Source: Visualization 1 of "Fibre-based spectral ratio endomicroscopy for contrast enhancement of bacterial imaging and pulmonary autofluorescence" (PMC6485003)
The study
The authors build a low-cost widefield endomicroscope that looks through a thin imaging fibre bundle (8100 cores). They test whether comparing two emission bands can help tell apart fluorescent sources with similar spectra, such as labelled bacteria and lung autofluorescence, in whole ventilated human lungs ex vivo.

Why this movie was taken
It appears to be the label-free recording of human lung tissue, with no added fluorophore or bacteria; the exact lung region is not stated. Excitation is at 470 nm. Colour gives the spectral ratio, short band (about 470-605 nm) divided by long band (about 605-800 nm): magenta is low, yellow is high (colour bar about 0.04 to 0.21). Brightness gives fluorescence intensity. The two bands are derived from images taken in sequence (50 ms exposures, 10 fps acquisition), and values are interpolated between cores. Single panel; axes appear to be in pixels. The bundle's field is 450 µm corner to corner. No clock is shown, and playback speed is not stated.

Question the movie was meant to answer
How does the spectral ratio of unlabelled lung tissue look across the field, and does it differ between structures?

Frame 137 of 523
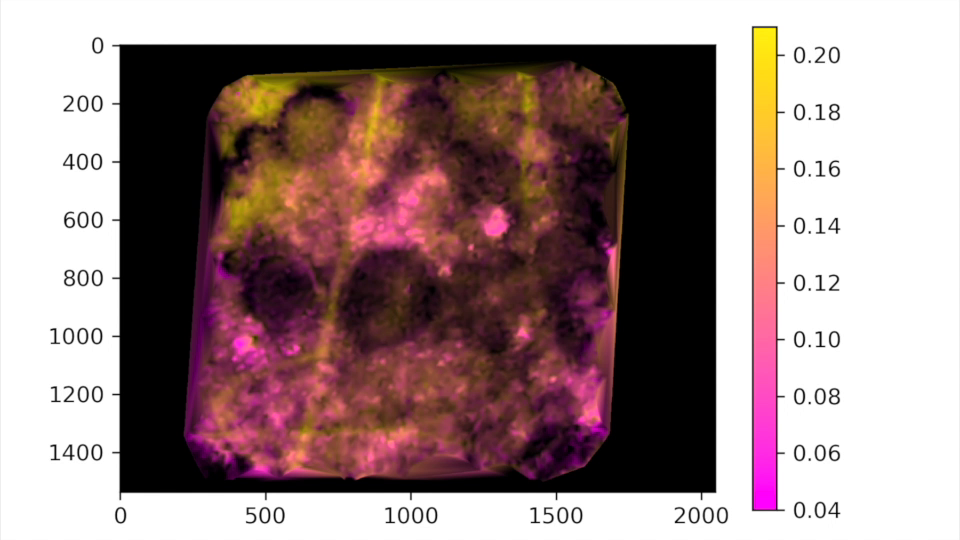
Distal human lung is built from air spaces whose thin walls carry epithelium, capillaries and a scaffold of elastin and collagen; elastin lets the walls stretch with each breath and recoil. Macrophages patrol the air-space surface and clear particles. With no dye added, 470 nm light excites only the tissue's own fluorophores, known from other work to include elastin, some collagen, flavins and lipofuscin-like pigment. The experiment asks whether these sources differ in spectral ratio, since overlapping autofluorescence could hide labelled bacteria.

Here the tissue is already spectrally mixed. A long, slender strand, roughly 10 µm wide, and thinner branches carry a higher ratio than much of the surrounding tissue, so they emit relatively more at shorter wavelengths; their shape suggests elastin-rich fibres. Bright, compact bodies, the clearest about 20 µm across, have a lower ratio. They fit pigment-laden macrophages in size, but debris or cell clusters are possible. The dim rounded areas flanking the strand, about 60–80 µm wide, are probably air spaces, though small for inflated human alveoli; compression by the fibre tip, partial collapse or trapped bubbles could explain that. The upper corner's high ratio follows no single structure, so its source is unclear. One frame cannot show ventilation movement, and motion between the sequential bands could distort ratios at edges.

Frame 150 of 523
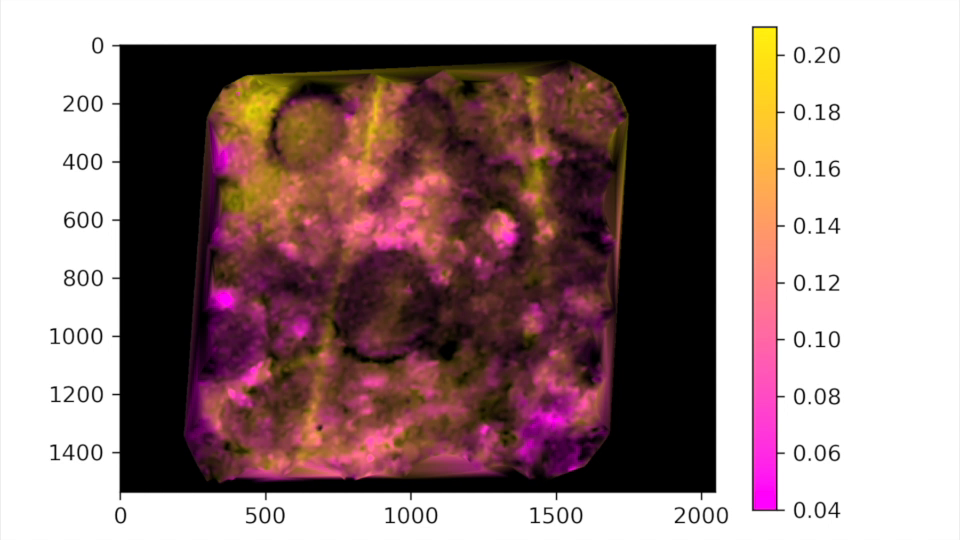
The lung's fibre scaffold stays nearly in place while material beside it shifts, so this is not the whole tissue sliding past the fibre tip. The long strand keeps its course and its high ratio, which supports a real spectral property. The rounded area on one side of it travels roughly 50–60 µm toward the edge of the field, mostly in the later part of the interval, while its larger neighbour across the strand barely moves. A fixed alveolus would be expected to move with its supporting fibres, so my earlier reading of the mobile one as an air space now looks less likely than a bubble in airway-lining fluid, though tissue layers sliding at different depths could look similar. Ventilation or changing fibre contact probably drives this, but no breathing cycle is visible.

The isolated bright body shifts slightly and now shows opposed high- and low-ratio sides. Movement between the sequential bands probably explains that, as well as much of the new patchiness around moving material, rather than changed fluorophores.

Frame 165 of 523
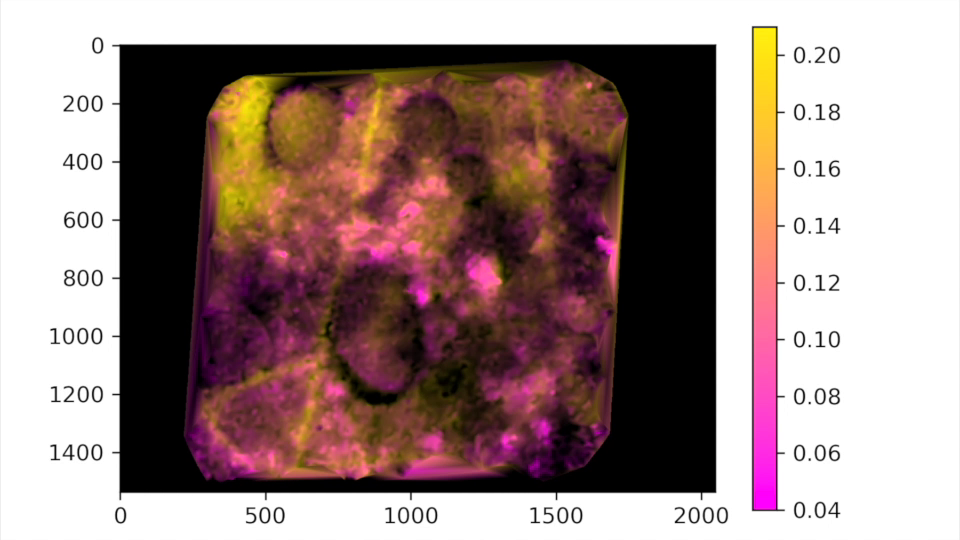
The lung's fibre scaffold holds still while loose material keeps being swept over it. The long strand and its side branch keep their course and high ratio throughout. First, small low-ratio bodies come and go between successive images around the strand's lower half and the rounded area's rim, some beside a dim high-ratio patch, as loose cells or debris would if they moved between the two bands. The large rounded area beside the strand stays almost unchanged until the end, then its leading edge advances about 30 µm and it stretches into an oval roughly 100 by 70 µm. The isolated bright body moves about 35 µm in nearly the same direction, so both were probably carried by one pulse of surface fluid, driven by ventilation or a shift in fibre pressure.

This corrects my reading of the larger area as a fixed air space: a bubble or fluid pocket now fits better, although movement between the two bands could exaggerate its stretch.

The bright body now has a low ratio nearly throughout, supporting motion as the cause of its earlier split. A loosely attached macrophage or cell clump fits, but crawling is unlikely for so abrupt a shared shift.

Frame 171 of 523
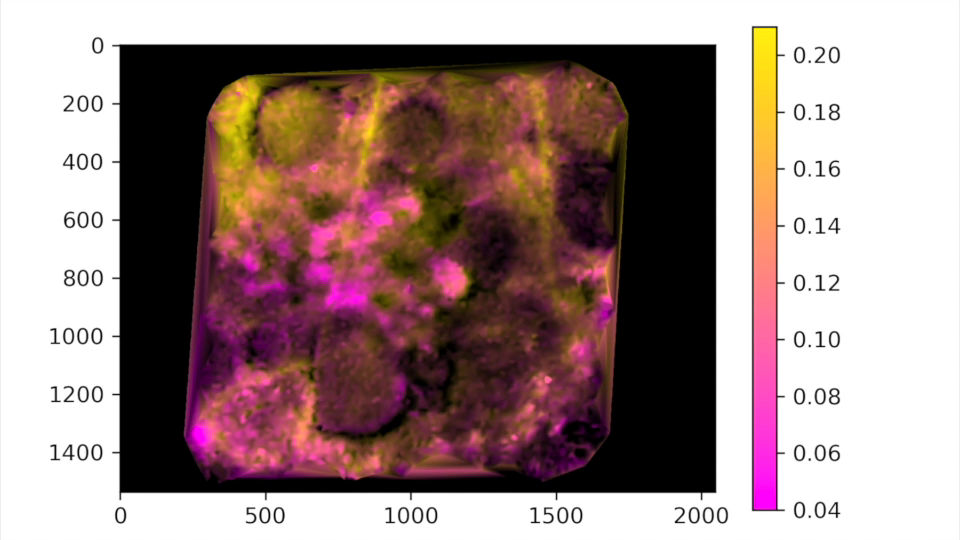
The mobile material over the lung's fibre scaffold keeps flowing and deforming against it, over two successive steps. The large rounded area advances at its front by about 20 µm, then its rear draws up, shortening it again. Its side ends nearly straight along the long strand, as if a soft bubble or fluid pocket were pressed against a firmer, probably elastin-rich ridge, which strengthens the bubble reading. A small dark-rimmed outline, roughly 30 µm wide, appears against its outer side, probably a second small bubble caught in the same flow.

The bright body moves roughly 25–30 µm mainly sideways, toward the strand, while the pocket moves along it. This weakens my earlier idea of one uniform pulse; fluid diverging around the pocket, or layers shearing at different depths, fits better.

Low-ratio patches gather behind the pocket, perhaps cells or debris, though motion between bands can create such contrast. A second slender, higher-ratio strand at the far side, whose upper part could already be seen, becomes clearer farther down, probably uncovered or brought into contact with the fibre tip.

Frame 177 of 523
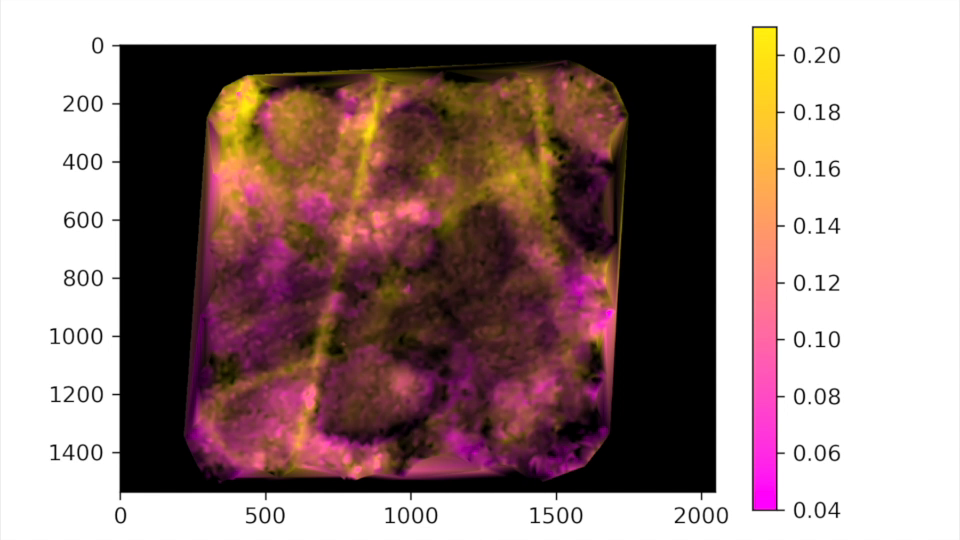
The loose material over the lung's fibre scaffold clears, and the elastin-like strand comes back into view along nearly its whole length, on the same course as before. Most of the low-ratio patches that hid its middle go early in the interval. A bright low-ratio clump is left wedged between the strand and the rounded pocket, with a tail along the strand, and it then disperses to a small remnant. Material was probably squeezed through the gap by flowing surface fluid; soft cells or mucus-like debris would fit. The uncovered strand keeps a higher ratio than its surroundings, so its low readings while covered probably reflected overlapping sources or motion between bands, not a changed fibre.

The pocket's rear draws up by about 25–30 µm and it widens away from the strand, becoming a broader oval, as a soft body would when pressure shifts. A bright patch now lies within its outline. It could be the isolated body, carried there, but I cannot trace that. If it lies inside, a fluid or mucus pocket fits better than an air bubble; a cell above or below would fit either.

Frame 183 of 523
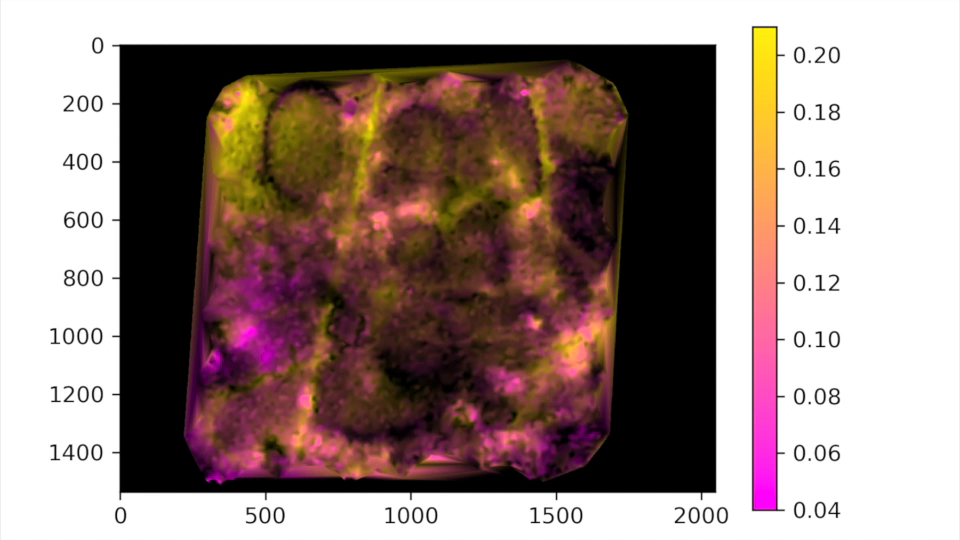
The lung's long strand is hidden again, so the clearing I described was brief. Its middle is lost over roughly 50 µm and its side branch fades, while the exposed ends keep their course and higher ratio. Loose material probably covers part of it, but a small round outline, about 25–30 µm across with a dark rim, also appears against the strand just below the hidden stretch and keeps its place; a small bubble or fluid pocket fits, and its dark margin may hide some of the fibre. A low-ratio mass enters from beside the strand and travels about 25–30 µm toward it, as cells or mucus-like debris carried in fluid might. By contrast, a small bright body on the lower strand stays put, so it is probably attached; an adherent macrophage is one possibility.

The rounded pocket beside the upper strand lengthens from about 60 to 95 µm with little widening, consistent with a soft bubble or fluid pocket being squeezed or uncovered. The bright patch within the lower pocket fades without visibly crossing its edge. A cell leaving focus or being covered fits, so it no longer helps decide what fills the pocket. Near the far edge, moving material flips from low to high ratio, probably because it moved between the two bands.

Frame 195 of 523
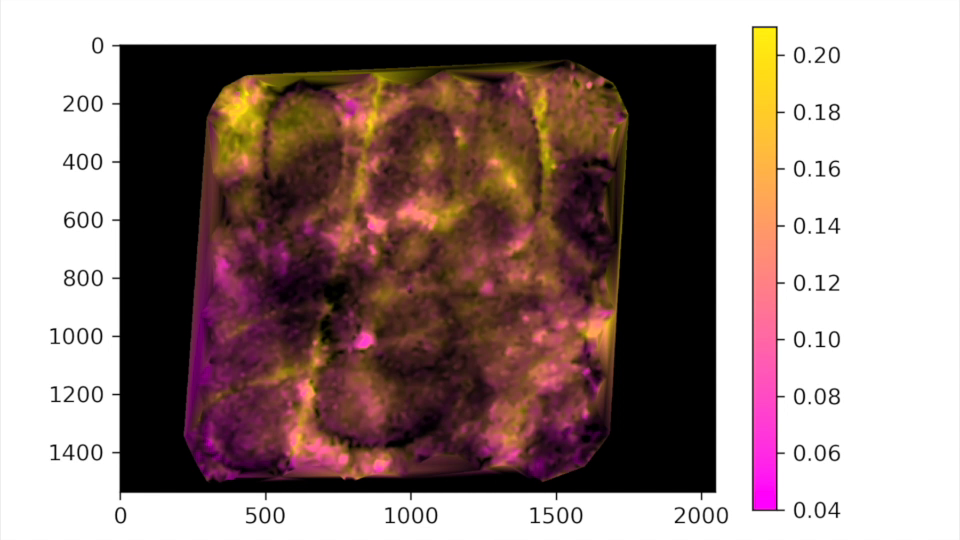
Loose low-ratio material slides off the lung's fibre scaffold, and the long strand and its side branch reappear along their old course. They stay exposed for most of the interval, the strand still at a high ratio, so the earlier loss was cover rather than damage. The small body on the lower strand stays put while its neighbours are swept about, strengthening the adherent reading; an attached macrophage remains possible.

Then flow probably resumes abruptly. By the end a bright, very low-ratio body about 15 µm across has appeared between the strand and the lower pocket, and the strand beside it goes dark. The body fits a loose cell or clump, but if it arrived between the two bands its ratio is unreliable.

The lower pocket's bright patch returns in the same place, favouring something repeatedly covered or defocused over something washed away. High ratio retreats from both the upper pocket's inner end and the neighbouring corner, so a shifting overlying layer or changing fibre contact explains it better than the pocket's own contents.

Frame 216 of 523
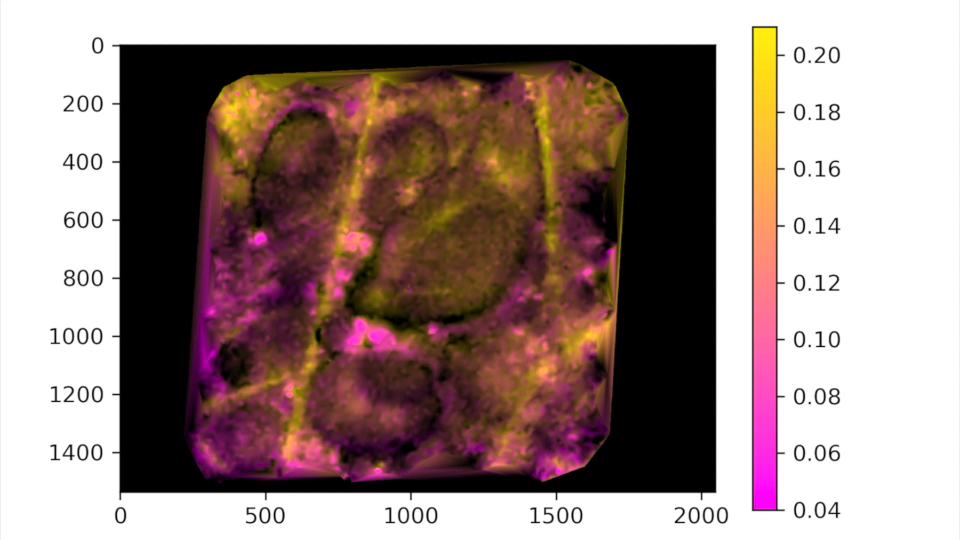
A large, smooth-edged pocket takes shape between the lung's two long strands and spreads across the tissue, probably air or clear fluid driven by ventilation or changing fibre pressure. It first stands out as a rounded area about 80 µm wide, then its inner edge advances roughly 60 µm toward the long strand, mostly late in the interval, leaving an oval about 140 by 100 µm. A faint high-ratio streak inside it holds its place as the edge moves past, so this is probably fixed tissue fibre seen through a transparent pocket, which favours a bubble or fluid over a solid mass.

Low-ratio bodies end up crowded between this pocket and the lower one, as loose macrophages or debris would if pushed into the gap. Both strands persist at a high ratio.

The lower pocket's bright patch now forms a crescent around a second rounded outline, so overlapping pockets fit better than the single covered cell I suggested. The dark rim at the advancing edge may partly reflect movement between bands.

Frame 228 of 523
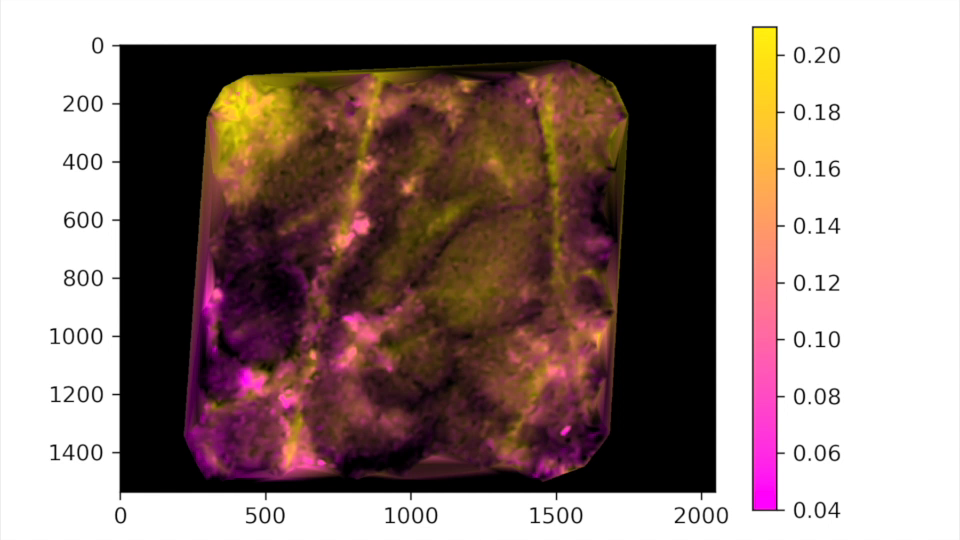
The large pocket between the lung's two strands retreats almost as readily as it spread, as expected of displaceable air or fluid. Its outer edge sweeps back roughly 60–70 µm, exposing tissue of similar high ratio. The fixed streak keeps its place, strengthening the view that we see fibres and wall through a transparent pocket.

Across the long strand, the dim upper pocket probably slides along it, early and fast. Its front advances about 90 µm, then slows into a rounded area, with low-ratio bodies crowded at its front, as loose macrophages or debris might be pushed by a moving interface. The corner's high ratio expands as the pocket leaves, so it probably belongs to underlying tissue. I cannot follow the pocket's outline continuously, so a second pocket might have replaced it.

Small bright bodies along the upper strand barely move and are probably attached. The strand's lower middle is obscured again, and the lower pocket loses its outline, consistent with shifting cover or contact.

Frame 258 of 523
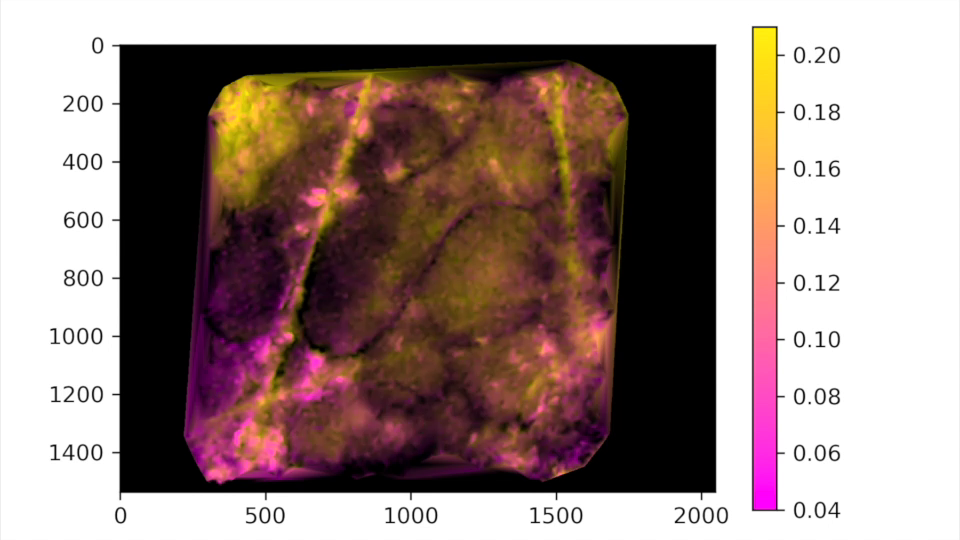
The lung's fibre scaffold itself now gives way: the two long strands, after shifting little, move apart by roughly 25–30 µm, mostly late in the interval. Ventilation probably stretches or tilts the tissue, but changing pressure from the fibre tip could do the same. This corrects my picture of a still scaffold under moving material.

Most of the movement belongs to the long strand, which swings by about 10 µm near its upper end and 20 µm halfway down. Its ratio stays high. The small bright bodies on it travel about 20–25 µm with it and toward its upper end, supporting attachment, and a body off the strand shifts about 15 µm the same way, so neighbouring tissue moves too. The side branch hardly moves, so its crossing with the strand simply slides along it; the fibres may lie at different depths, and the crossing cannot show whether the strand lengthens.

The large pocket's thin dark border is not still meanwhile. It first moves outward by about 30 µm, becoming nearly straight, then returns to an S as the strands part, while the pocket's rounded inner end swells against the long strand. Soft bubbles sharing a film fit, but since scaffold and pocket change together, adjoining air spaces are possible again. Low-ratio bodies shift about 35–40 µm ahead of the rim, as loose cells or debris would if pushed. The dark edge along the strand may partly be motion between bands.

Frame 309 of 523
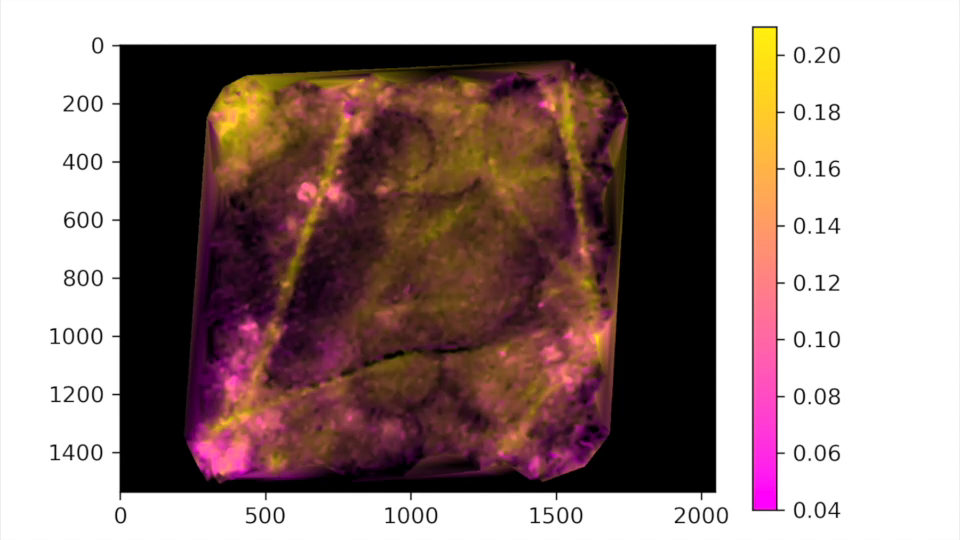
A soft pocket between the lung's two long strands spreads in two bursts, while the fibre scaffold beneath stays recognisable. First its tip pushes about 25–30 µm toward the crossing with the side branch, hiding or displacing the low-ratio bodies there, as the long strand shifts outward by a further 10–15 µm. Its S-shaped far border then rocks back and forth by about 20 µm. Late and abruptly, that border sweeps on by about 85 µm, nearly 45 µm of it between two successive images, until one edge spans most of the gap between the strands.

The border remains one line that can be followed through each step, so it does not rupture; a single interface advances and pushes aside or covers its neighbour. In mid-sweep a low-ratio streak marks where it had been, as movement between the two bands would produce. A fixed alveolar wall should not travel so far past its fibres, so adjoining air spaces become less likely. The new edge partly follows the side branch, probably pinned on that fibre, and high-ratio streaks remain visible inside, as through transparent air or fluid.

The bright body beside the upper strand moves with it and now shows a dimmer centre within a low-ratio ring, strengthening the attached-macrophage reading: pigmented cytoplasm around a dim nucleus.

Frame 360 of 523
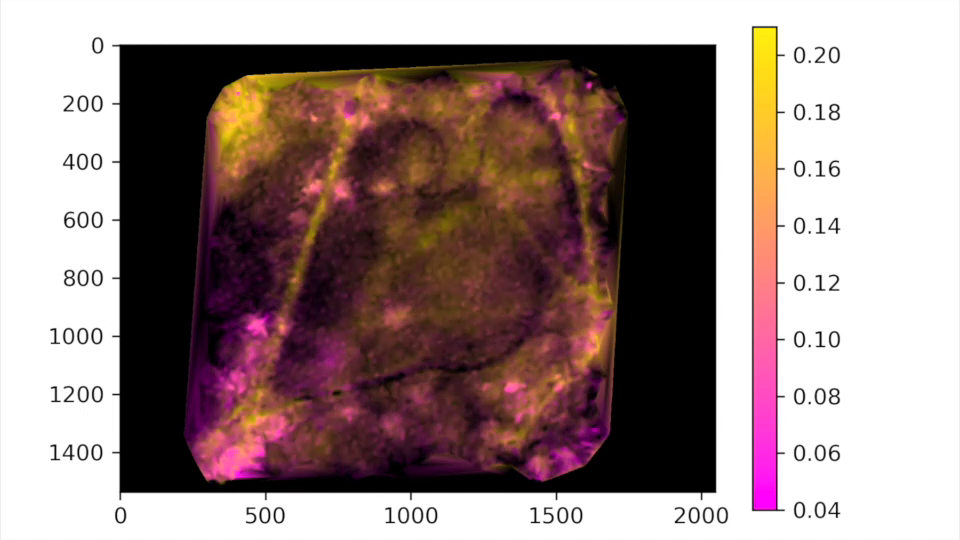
The large pocket between the lung's two long strands keeps expanding, but slowly now rather than in bursts. Its lower edge creeps outward by about 20 µm and rounds off beside the second strand, as a bubble or clear fluid pocket would while finding a new balance of pressure. A low-ratio clump ahead of the rim moves roughly 45 µm along and away from it, fastest early on, then nearly stops; loose cells or debris displaced by draining surface fluid would fit. The smaller rounded outline below the edge is lost in that same early phase, probably displaced or covered.

A faint low-ratio spot and the high-ratio streaks inside the pocket hardly move, consistent with attached material seen through it. The edge no longer follows the side branch, which fades, so any pinning was temporary.

The ring-like body by the long strand breaks into irregular patches without leaving the strand. That weakens my nucleus reading: a changing focus, or a cluster of cells, could explain it too.

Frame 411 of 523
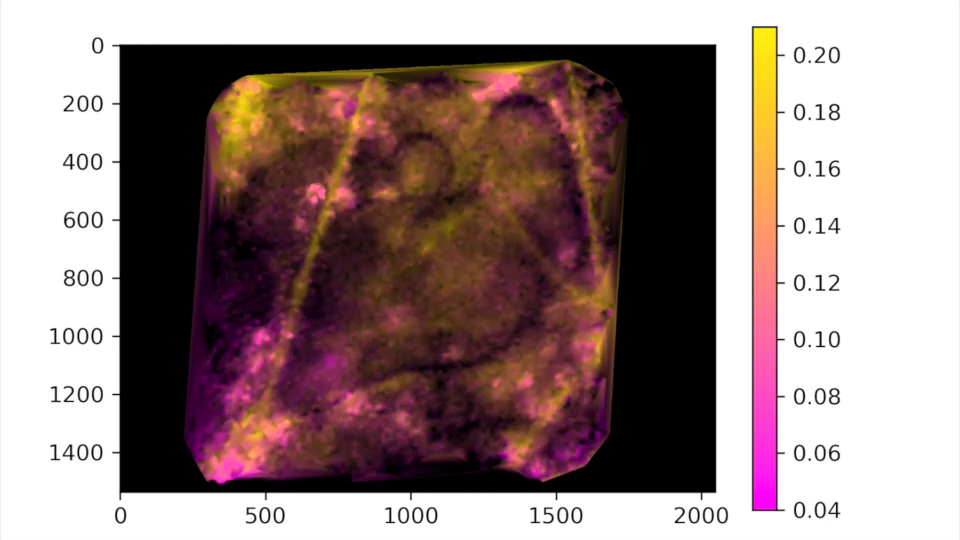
The large pocket between the lung's two long strands has settled into a near-steady shape, while loose material outside its rim keeps moving. Its lower edge ends almost where it began, as expected of a bubble or clear fluid pocket held by balanced pressure. The long strand shifts by no more than about 5 µm and keeps its high ratio, so the scaffold is not visibly stretching now.

Midway, the material below the rim is abruptly disturbed, leaving a dim gap several tens of micrometres wide. Low-ratio bodies then lie along the rim on either side of it, probably loose cells or debris displaced by a brief surge of surface fluid. The low-ratio fringe lining the rim during the surge soon vanishes, so it was probably motion between bands rather than a pigmented layer.

Beside the long strand, the broken-up body regains its ring in the same place. Changing focus now explains its break-up better than a dispersing cluster, so a single attached macrophage is again plausible, though unproven.

